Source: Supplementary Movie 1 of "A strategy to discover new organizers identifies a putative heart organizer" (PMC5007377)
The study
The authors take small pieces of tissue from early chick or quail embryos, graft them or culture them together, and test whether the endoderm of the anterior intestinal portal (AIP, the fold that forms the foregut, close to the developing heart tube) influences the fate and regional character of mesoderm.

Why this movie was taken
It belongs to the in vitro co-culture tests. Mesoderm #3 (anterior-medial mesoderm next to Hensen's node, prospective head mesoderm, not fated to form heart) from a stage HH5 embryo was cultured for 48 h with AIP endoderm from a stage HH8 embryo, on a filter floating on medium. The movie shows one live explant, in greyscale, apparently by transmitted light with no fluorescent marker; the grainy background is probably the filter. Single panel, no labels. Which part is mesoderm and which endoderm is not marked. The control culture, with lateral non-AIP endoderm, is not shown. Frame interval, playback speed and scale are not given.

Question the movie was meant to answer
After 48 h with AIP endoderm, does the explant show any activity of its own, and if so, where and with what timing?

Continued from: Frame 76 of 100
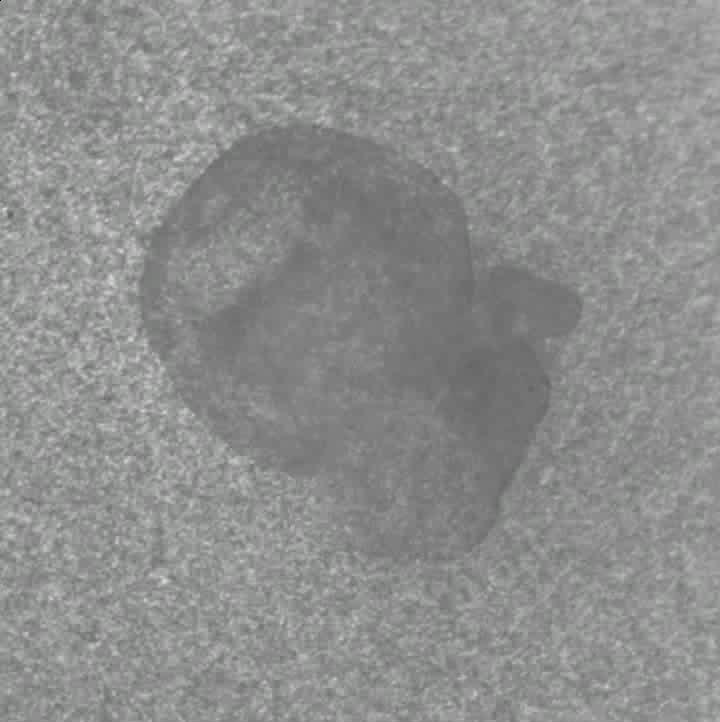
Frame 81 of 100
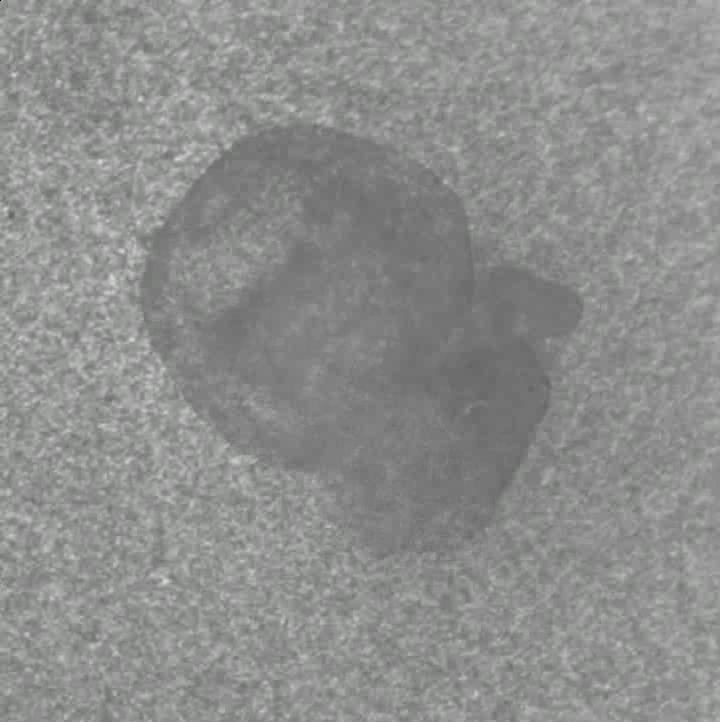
The contractile tissue rests through frame 80 and then contracts fully at frame 81, for the first time since frame 60. The lower lobe darkens, its outer corner and free lower-left margin draw in, and the neighbouring flank of the main body lifts. The vesicle's far rim also moves toward the lobes, as clearly as in any contraction so far, while the side lobe stays put.

Both ends converging, as at frames 32 and 60, fits a coupled, probably cardiomyocyte-like group pulling on attached tissue. The short, bright curved line reappears in the dense tissue above the lobe, at the same place as before. It was absent from the weak contractions at 57, 64, 67 and 72, so it probably marks a surface crease or cleft edge that forms only when shortening is strong enough to buckle the tissue. The same region still shortens as forcefully as before after a twenty-one-frame gap between full contractions, which argues against fading contractility and favours irregular recruitment, or contractions missed between samples.

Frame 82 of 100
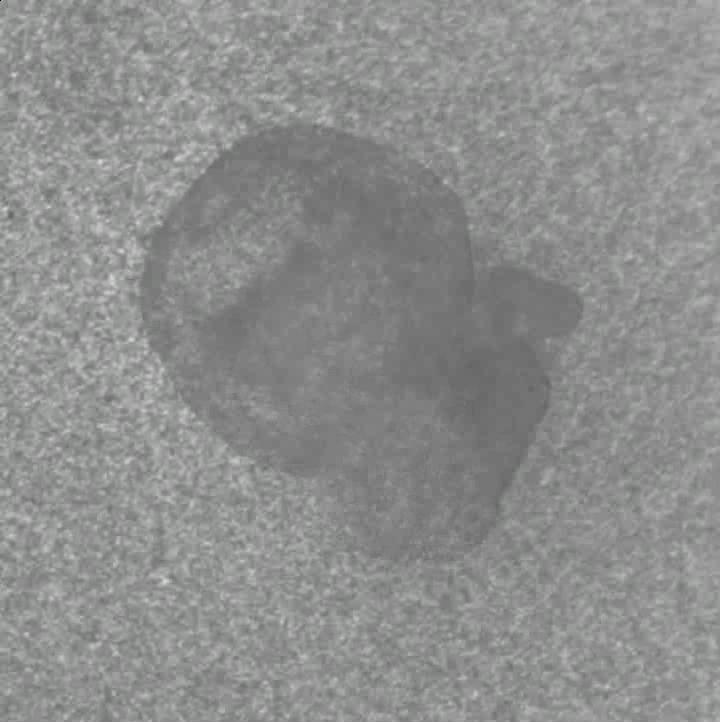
The contractile tissue relaxes fully, reversing the strong contraction of frame 81 within one frame step. The lower lobe lengthens again: its outer corner moves back out from the main body, its mottling turns paler and coarser, and the neighbouring flank settles outward. The dark band beside the vesicle-like patch and the vesicle's far rim shift slightly back toward that end, while the side lobe and filter stay put.

The short bright line in the dense tissue disappears at the same time, as it did after the earlier full contractions. This supports a crease that forms only while the tissue is compressed, though a brief glint from the tilted surface would behave the same way.

Calcium removal in probable cardiomyocytes would release the cross-bridges, letting the attached tissue recoil, much as at frame 33. The relaxation is as prompt late in the movie as it was early, so the cells show no sign of slower calcium clearance or stiffening, although the sampling would hide a modest change.

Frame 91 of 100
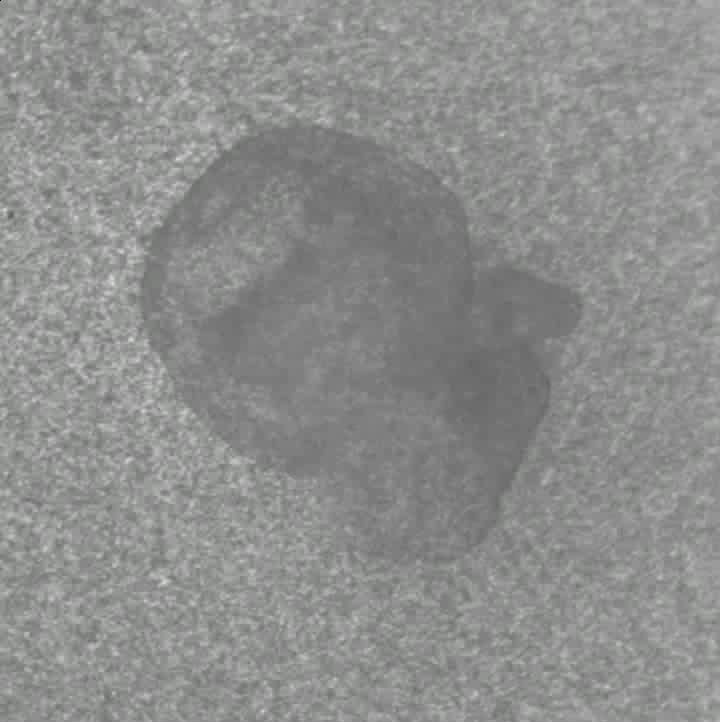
The contractile tissue rests for most of this interval but makes two weak contractions, at frames 85 and 90. At frame 85 the lower lobe's outer corner and margin draw in by about a third of the usual distance, the flank and nearby main body move with it, and all recover by frame 86. At frame 90 a smaller movement stays within the lobe. Neither pulls the vesicle rim or raises the bright line above the lobe. At frame 91 the texture changes everywhere, filter included, because the video is re-encoded every fifteen frames, but the lobe is back at its resting length.

So the probable cardiomyocytes remain active within four frames of the strong contraction at 81, and again five frames later. The mixture of full and weak contractions in the same place suggests that the size of the recruited cell group varies, as might happen if electrical coupling is immature. Brief contractions caught part-way by slow sampling would look similar, so neither variable recruitment nor a rhythm can be established from these.

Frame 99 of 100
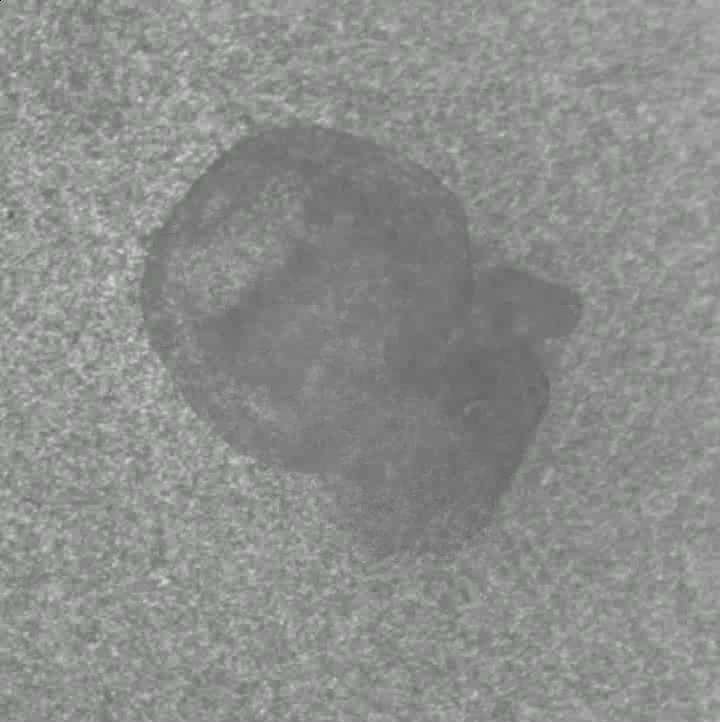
The contractile tissue rests, apart from a barely visible twitch of the lower lobe at frame 94, and then contracts fully within one frame step, closely matching frame 81. By frame 99 the lobe darkens and loses its coarse mottling, its outer corner draws in, its free lower-left margin sharpens where it meets the main body, and the vesicle rim is tugged slightly, while the side lobe and filter stay put. The bright curved line reappears in the dense tissue above the lobe, so the tissue probably buckles along the same crease each time, as expected if one stable group of coupled, probably cardiomyocyte-like cells pulls along fixed attachments.

Full contractions have now come at intervals of ten, eight, eight, sixteen, twelve, twenty-one and eighteen frames. They are wider apart in the later half, where weak contractions fill the gaps, so the spacing of all contractions is irregular at this sampling. The explant clearly contracts on its own to the end of the movie; heart identity and mesodermal origin need markers and the control culture.

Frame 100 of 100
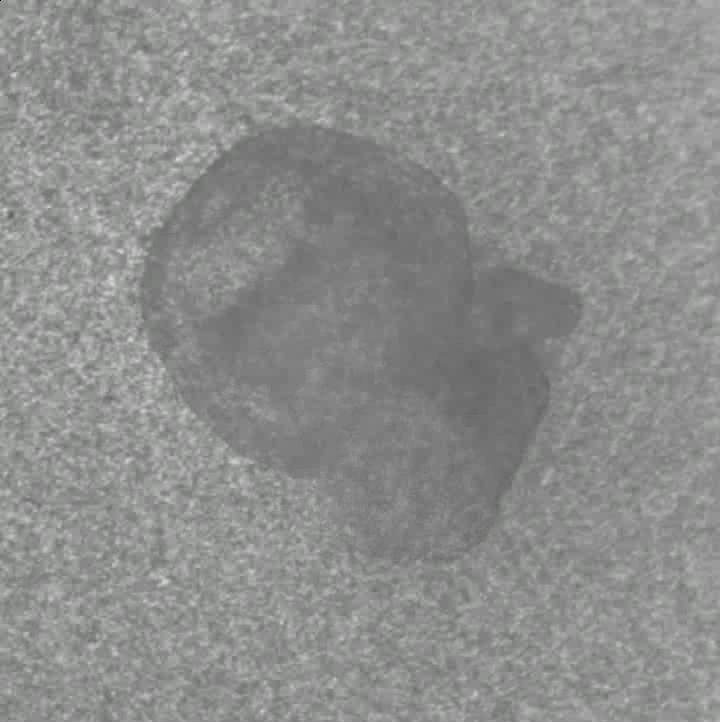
The contractile tissue relaxes within one frame step, ending the frame 99 contraction just as it ended every earlier one. The lower lobe lengthens and regains its pale, coarse mottling, its outer corner moves back out, and the neighbouring flank settles outward, while the side lobe and filter stay put. The bright curved line disappears again. It has now come and gone with each full contraction, faintly in the first and most clearly at 32, 60, 81 and 99, which favours a surface that buckles reversibly, although a glint from tilting tissue remains possible.

Such prompt reversal fits probable cardiomyocytes clearing calcium and releasing their cross-bridges, with the attached tissue recoiling. After 48 h, then, the explant shows brief, repeated contractions, full and weak, centred on the lower lobe and adjoining main body and separated by longer rests; their true rate remains unsettled. This is consistent with AIP endoderm promoting heart muscle, but the movie alone cannot show induction, identify the muscle type, or exclude contractile cells carried over with either tissue.

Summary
This explant joins head-fated mesoderm to AIP endoderm and, after 48 h together, contracts without any visible stimulus. It rests for most of the movie. Full contractions occur at frames 6, 16, 24, 32, 48, 60, 81 and 99, and weaker ones at 11, 57, 64, 67, 72, 85 and 90, with a trace at 94. In each full contraction the lower lobe compacts and darkens, and its outer corner and lower-left margin draw toward the main body by about one percent of the explant's long axis. The vesicle-like end is also tugged inward, slightly in most and hardly at all at 24. The small side lobe holds still. Every full contraction appears within one frame step and is gone in the next.

Such cycles fit coupled cells, probably cardiomyocytes, that shorten as cytosolic calcium rises and relax as it is cleared while attached tissue recoils. Resting shape hardly changes from frame 1 to 100, so this is reversible contraction rather than growth or migration. Field-wide texture changes every fifteen frames (16 to 91) are re-encoding; only at frame 16 does one coincide with a real contraction.

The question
The movie answers this partly. It clearly shows that the explant moves on its own: the lower lobe and adjoining main body shorten and recover, best seen in frames 31–33, 59–61, 80–82 and 98–100. Where force is generated is less certain, because the vesicle-like end may be dragged passively.

Timing is only partly answered. Full contractions are ten, eight, eight, sixteen, twelve, twenty-one and eighteen frames apart: fairly even at first, then wider and uneven, with weak contractions in most of the later gaps. The explant does not move at all between frames 33 and 47. Each contraction occupies less than two frame intervals, so some may be missed or caught part-way, and the frame interval is unknown, so no rate follows. The activity is consistent with AIP endoderm promoting heart muscle; in other work anterior endoderm provides cardiogenic signals to adjacent mesoderm (PMC6411699). Heart identity, mesodermal origin and induction need markers and the control culture. Head mesoderm also normally forms skeletal muscle of the jaw (PMC6994716), so muscle type is not settled by movement alone.

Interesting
First, contraction is regional: the lower lobe shortens while the side lobe hardly moves. Muscle may form only near the endoderm, or the side lobe may be endoderm itself. I am confident of the pattern, not the cause. Quail mesoderm with chick endoderm, stained for a quail marker and sarcomeric myosin, would test this.

Second, contractions come in two sizes. Weak ones mostly stay within the lower lobe, reach the flank and main body at 67 and 85, and cluster in the second half. Excitation may sometimes fail to spread through an immature, poorly coupled patch, or slow sampling may catch full contractions part-way. I am confident that both sizes occur, and unsure why. Continuous high-speed calcium imaging would measure true intervals, locate the initiation site and show whether weak contractions involve fewer cells.

Third, a bright curved line appears in the dense tissue above the lobe with each full contraction, faintly at 6 and strongly at 32, 60, 81 and 99, fades or disappears in the next frame, and is missing from the weak ones. It could be a crease at a mechanical boundary between muscle and stiffer tissue, or a glint. The link with strong shortening is firm, over eight contractions; its nature is not. Imaging at several focal planes, then sections, would show which.

